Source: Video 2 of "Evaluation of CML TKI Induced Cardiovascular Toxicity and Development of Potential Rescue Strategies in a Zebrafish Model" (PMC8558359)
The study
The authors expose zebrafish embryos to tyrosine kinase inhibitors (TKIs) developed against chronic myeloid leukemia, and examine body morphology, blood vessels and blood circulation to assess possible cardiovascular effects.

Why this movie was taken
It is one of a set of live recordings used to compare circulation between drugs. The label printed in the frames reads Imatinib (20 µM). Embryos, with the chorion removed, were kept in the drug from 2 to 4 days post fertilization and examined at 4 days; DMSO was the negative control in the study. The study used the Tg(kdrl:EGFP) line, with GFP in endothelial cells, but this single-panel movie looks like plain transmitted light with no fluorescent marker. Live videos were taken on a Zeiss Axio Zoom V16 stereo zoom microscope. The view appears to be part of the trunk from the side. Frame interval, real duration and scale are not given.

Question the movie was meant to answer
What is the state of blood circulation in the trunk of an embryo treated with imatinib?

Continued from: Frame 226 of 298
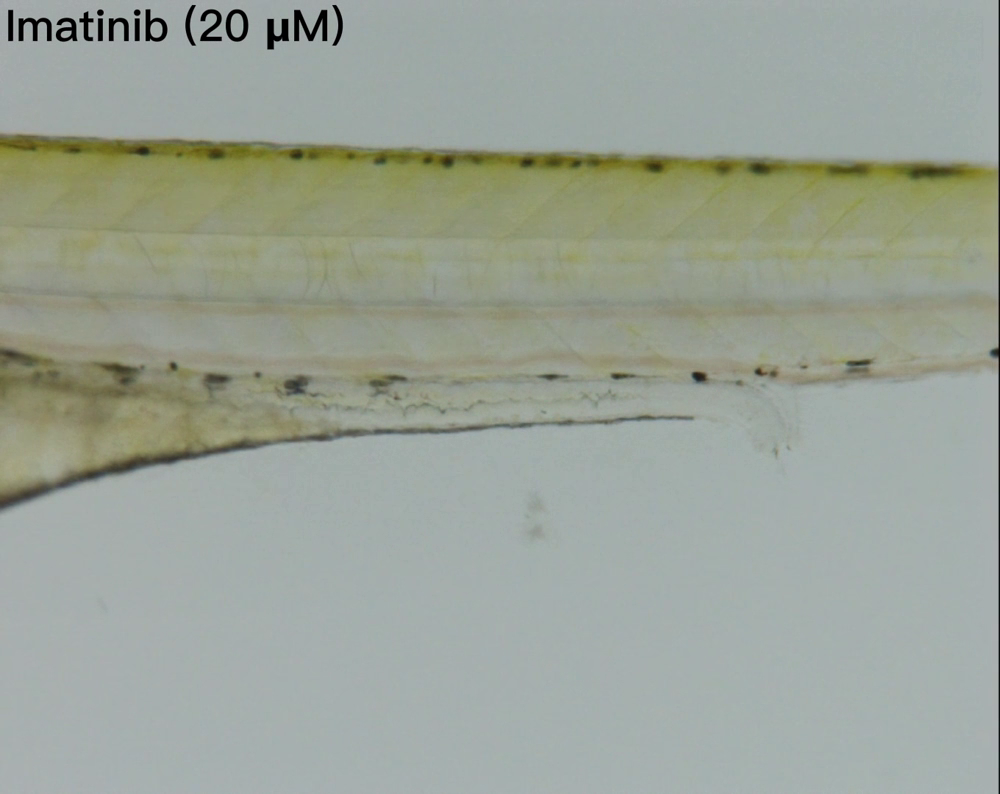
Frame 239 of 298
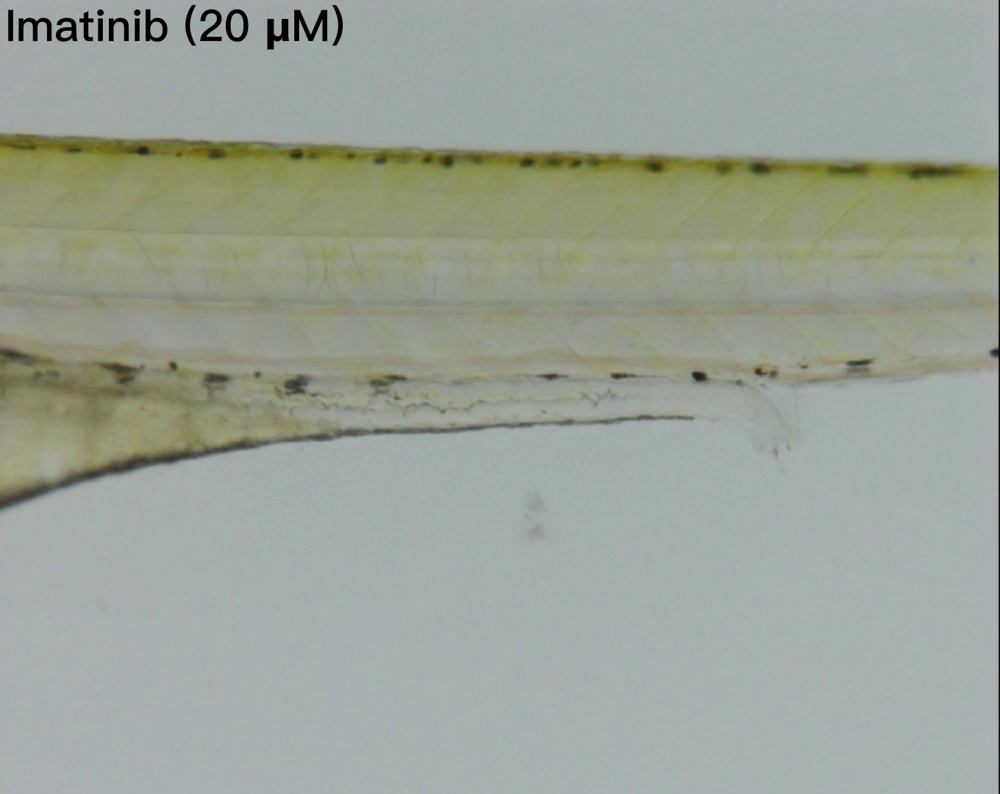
Both limbs of the trunk circulation keep running. In the aorta above the gut, a dense patch moves tailward by between one and two segments, and the vein carries its cells headward at the established pace. A new dense group enters the vein from the tail. None of the patches lingers, so no part of the vessel is collecting cells.

Stasis would look different. In a dasatinib-treated embryo from the same study, filmed in the same way, dense pools of blood lie along the ventral trunk and stay in place, and no pattern travels along the vessels. Here the vessels are evenly filled and their fine pattern keeps being replaced. Imatinib at this dose therefore leaves this embryo's flow intact where another kinase inhibitor is associated with stalled blood.

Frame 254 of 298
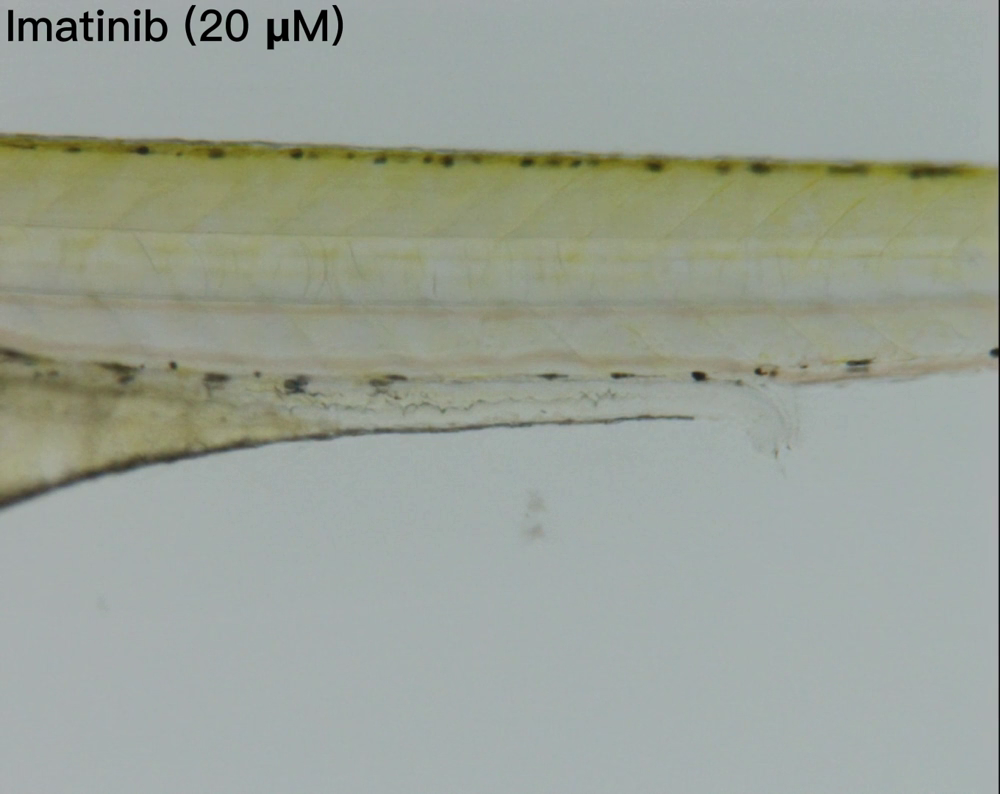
The circulation continues unchanged, with venous blood moving headward along the gut and aortic blood tailward. Above the yolk, another file of red cells begins its slow descent through a segmental vein, so fresh cells are still reaching the dorsal vessels of the trunk and returning.

Drug dose limits what this preserved flow means. In patients, imatinib typically circulates at a few micromolar, so 20 µM in the water is high. Removing the chorion takes away one barrier, but uptake through the skin and gut, and clearance by the young liver, set the concentration that reaches endothelium and heart. The moving blood, intact myotomes and smooth yolk surface argue against gross damage to trunk vessels or heart function at this bath dose, without showing how strongly any kinase was inhibited inside the embryo.

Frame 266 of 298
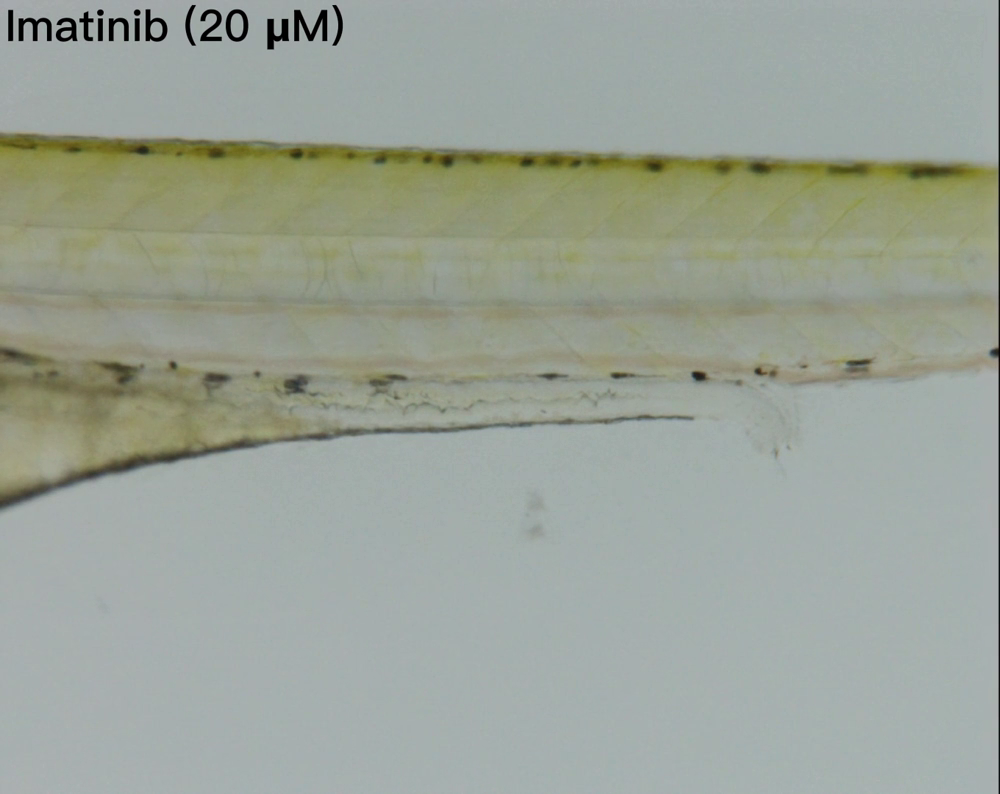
Blood still flows through both axial vessels: headward in the vein behind the vent, where a dense group advances about a segment, and tailward in the aorta. One segmental vein behind the vent now carries few or no visible cells, while the one above the yolk is still draining. Red cells reach such narrow vessels irregularly, so an interval without cells need not mean that plasma flow has stopped.

The tissue beside the vessels stays free of visible blood or swelling. Imatinib could push barrier function either way: in patients it often causes fluid retention, perhaps through PDGF receptor inhibition, whereas in cultured endothelium and mice its block of ABL-family kinases can limit leak [PMC3868616]. Neither effect can be read here. Red cells staying inside the vessels excludes only obvious bleeding in this view, because plasma could seep out without any haemoglobin to reveal it.

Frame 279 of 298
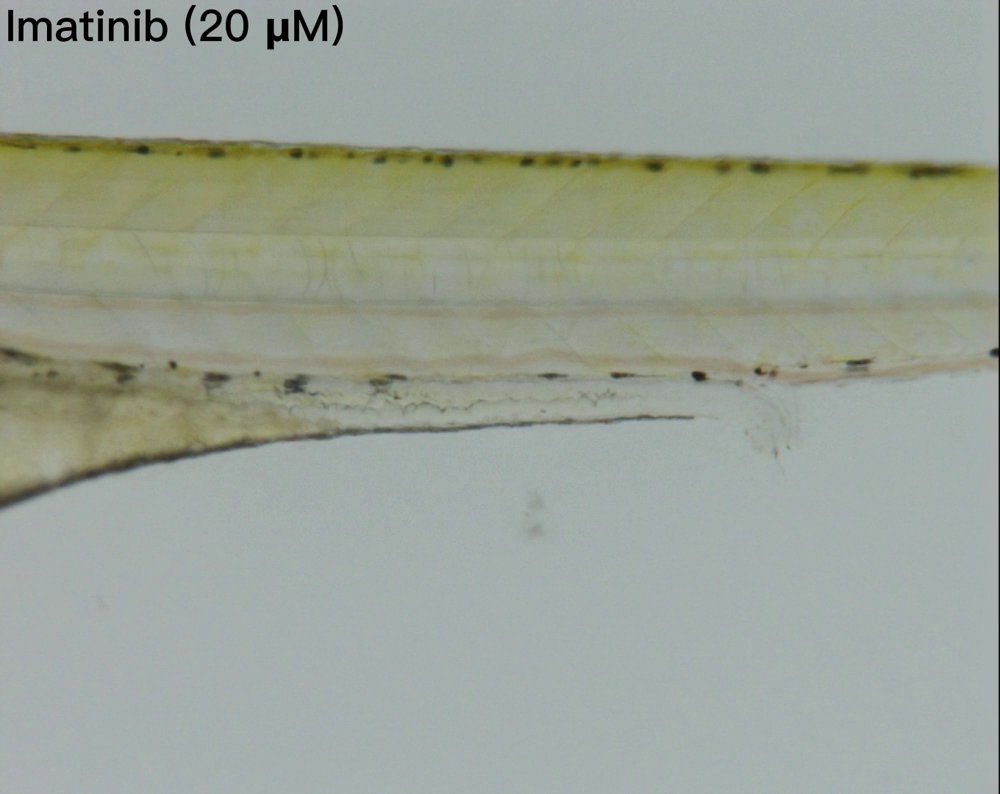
The venous stream continues headward and a cell-poor stretch enters it from the tail, followed above the gut by denser blood further along. Above the yolk, the file of red cells in the segmental vein keeps descending. The gut and vent show no clear contraction wave.

The flow shows no intermediate, failing state. In zebrafish of this age, peak speeds of several hundred micrometres per second or more are normal in the axial vessels [PMC9251365], so a red cell crosses several cell lengths between images and only groups can be matched. A failing circulation often shows sluggish or back-and-forth movement, particularly in the vein. Here the matched groups keep the same direction as in earlier intervals and a similar pace, with no reversal and no creeping column in the axial vein. The slow descent in segmental veins belongs to their small calibre and is not a sign of failure.

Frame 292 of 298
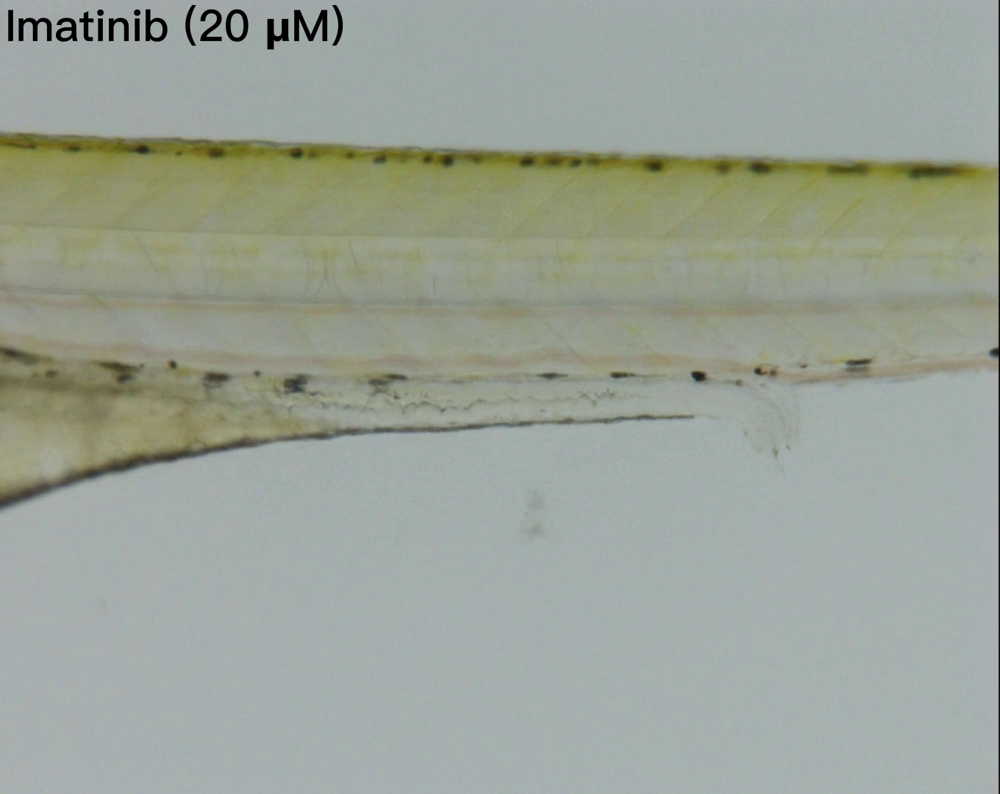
The trunk circulation is still running near the end of the recording. A dense group of red cells enters the vein behind the vent and moves headward, blood above the gut advances at nearly a segment per new image, and the file of cells above the yolk reaches the lower end of its segmental vein. The aorta's patches are too faint to give a direction in this short stretch.

Over the whole movie, this embryo keeps forward flow in aorta, axial vein and several segmental veins after two days in imatinib, with no visible bleeding, plugging or venous congestion. Compared with a DMSO embryo from the same study, blood in its trunk vein moves at least as far per image. Imatinib at 20 µM therefore does not visibly impair trunk perfusion here. A heart view and faster imaging would be needed to detect a change in heart rate or stroke volume.

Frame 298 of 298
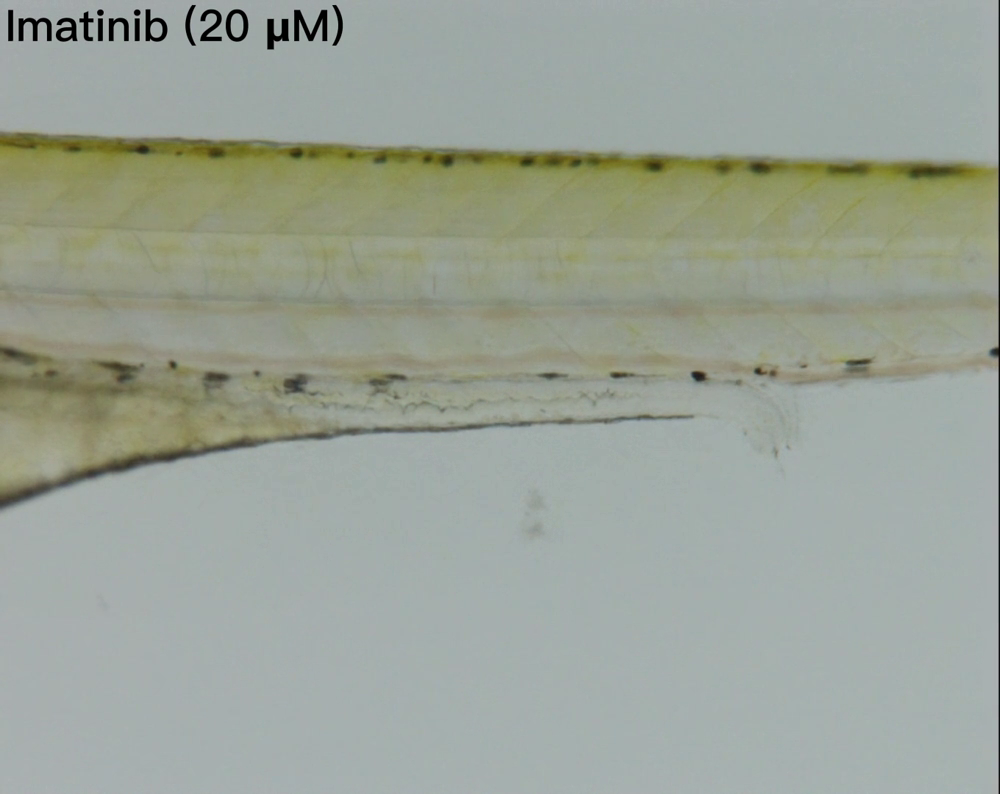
Blood still moves headward in the vein during these last frames, above the gut and, a little more slowly than before, behind the vent. So few images fall here that the apparent slowing lies within the usual variation of the pulsing flow. No new clump, gap or leak appears. The aorta's patches change from image to image, as moving blood would make them, but cannot be matched reliably in so short a stretch.

After two days in 20 µM imatinib, this embryo therefore has intact, perfused trunk vessels: tailward flow in the aorta, drainage through segmental veins and headward return in the axial vein. Its flow direction is established; absolute speed is not, because scale and frame interval are unknown.

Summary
In this 4-day zebrafish embryo, the trunk circulation runs throughout the movie. Red cells travel tailward in the dorsal aorta beneath the notochord and return headward in the axial vein, from behind the vent to above the gut and yolk. Single cells are not resolved, but dense and sparse groups of them can be followed. One dense group enters the vein behind the vent at about frame 40 and passes into the vein above the gut by frame 69; another covers some five muscle segments between frames 140 and 164. In the aorta, a group moves about three segments tailward between frames 78 and 93. Files of red cells also descend slowly through segmental veins, as at frames 200–225 behind the vent and 247–291 above the yolk, so the vessels of muscle and neural tube are perfused. Vessel calibre stays steady and no bleeding, fixed clump or congestion appears. The heart is unseen, but sustained one-way flow means that it is very probably beating. A new image appears only about every third frame and real timing and scale are unknown, so heart rate and absolute speed cannot be read.

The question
The movie answers the question: after two days in 20 µM imatinib, blood circulates through the trunk in the normal directions, through aorta, segmental veins and axial vein. Other recordings from the study support this. A DMSO embryo shows the same pattern, and blood in the imatinib embryo's vein above the gut moves about 1.4 times as far per image, so there is no sign of slowing. In a dasatinib-treated embryo (10 µM), blood lies in still pools and nothing travels along the vessels. One embryo per condition, pulsing flow and an unstated frame interval mean that a modest effect on speed, in either direction, cannot be judged. Direction of flow in individual segmental arteries is also not secure.

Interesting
Melanophores line the dorsal and ventral stripes but are almost absent along the flank midline. The DMSO embryo looks similar, with comparable dorsal numbers (about 12, against 14 here), so this is unlikely to be a drug effect. Kita is needed for migration before two days and survival afterwards [PMC1781495], so treatment from two days could test only survival, and no loss is visible. Counting them over later days, beside *kita* mutants, would test this further.

Yellow pigment, probably in xanthophores, spreads over the dorsal flank here and in the DMSO embryo. Embryonic xanthophores depend on Csf1ra, related to CSF1R, which imatinib inhibits in mammals [PMC3868616]. They may have dispersed before treatment, or signalling may remain sufficient. I am fairly sure of the pigment, not the explanation. Earlier treatment and a xanthophore reporter would test this.

The gut shows no clear peristaltic wave; its folds near the yolk only creep headward, by about three percent of a segment over the movie. Anaesthesia, short recording or immature motility could explain this; impaired KIT-dependent pacemaker cells are a speculative alternative. Confidence is low. Film longer without anaesthetic, against DMSO controls, and label enteric neurons and pacemaker cells.

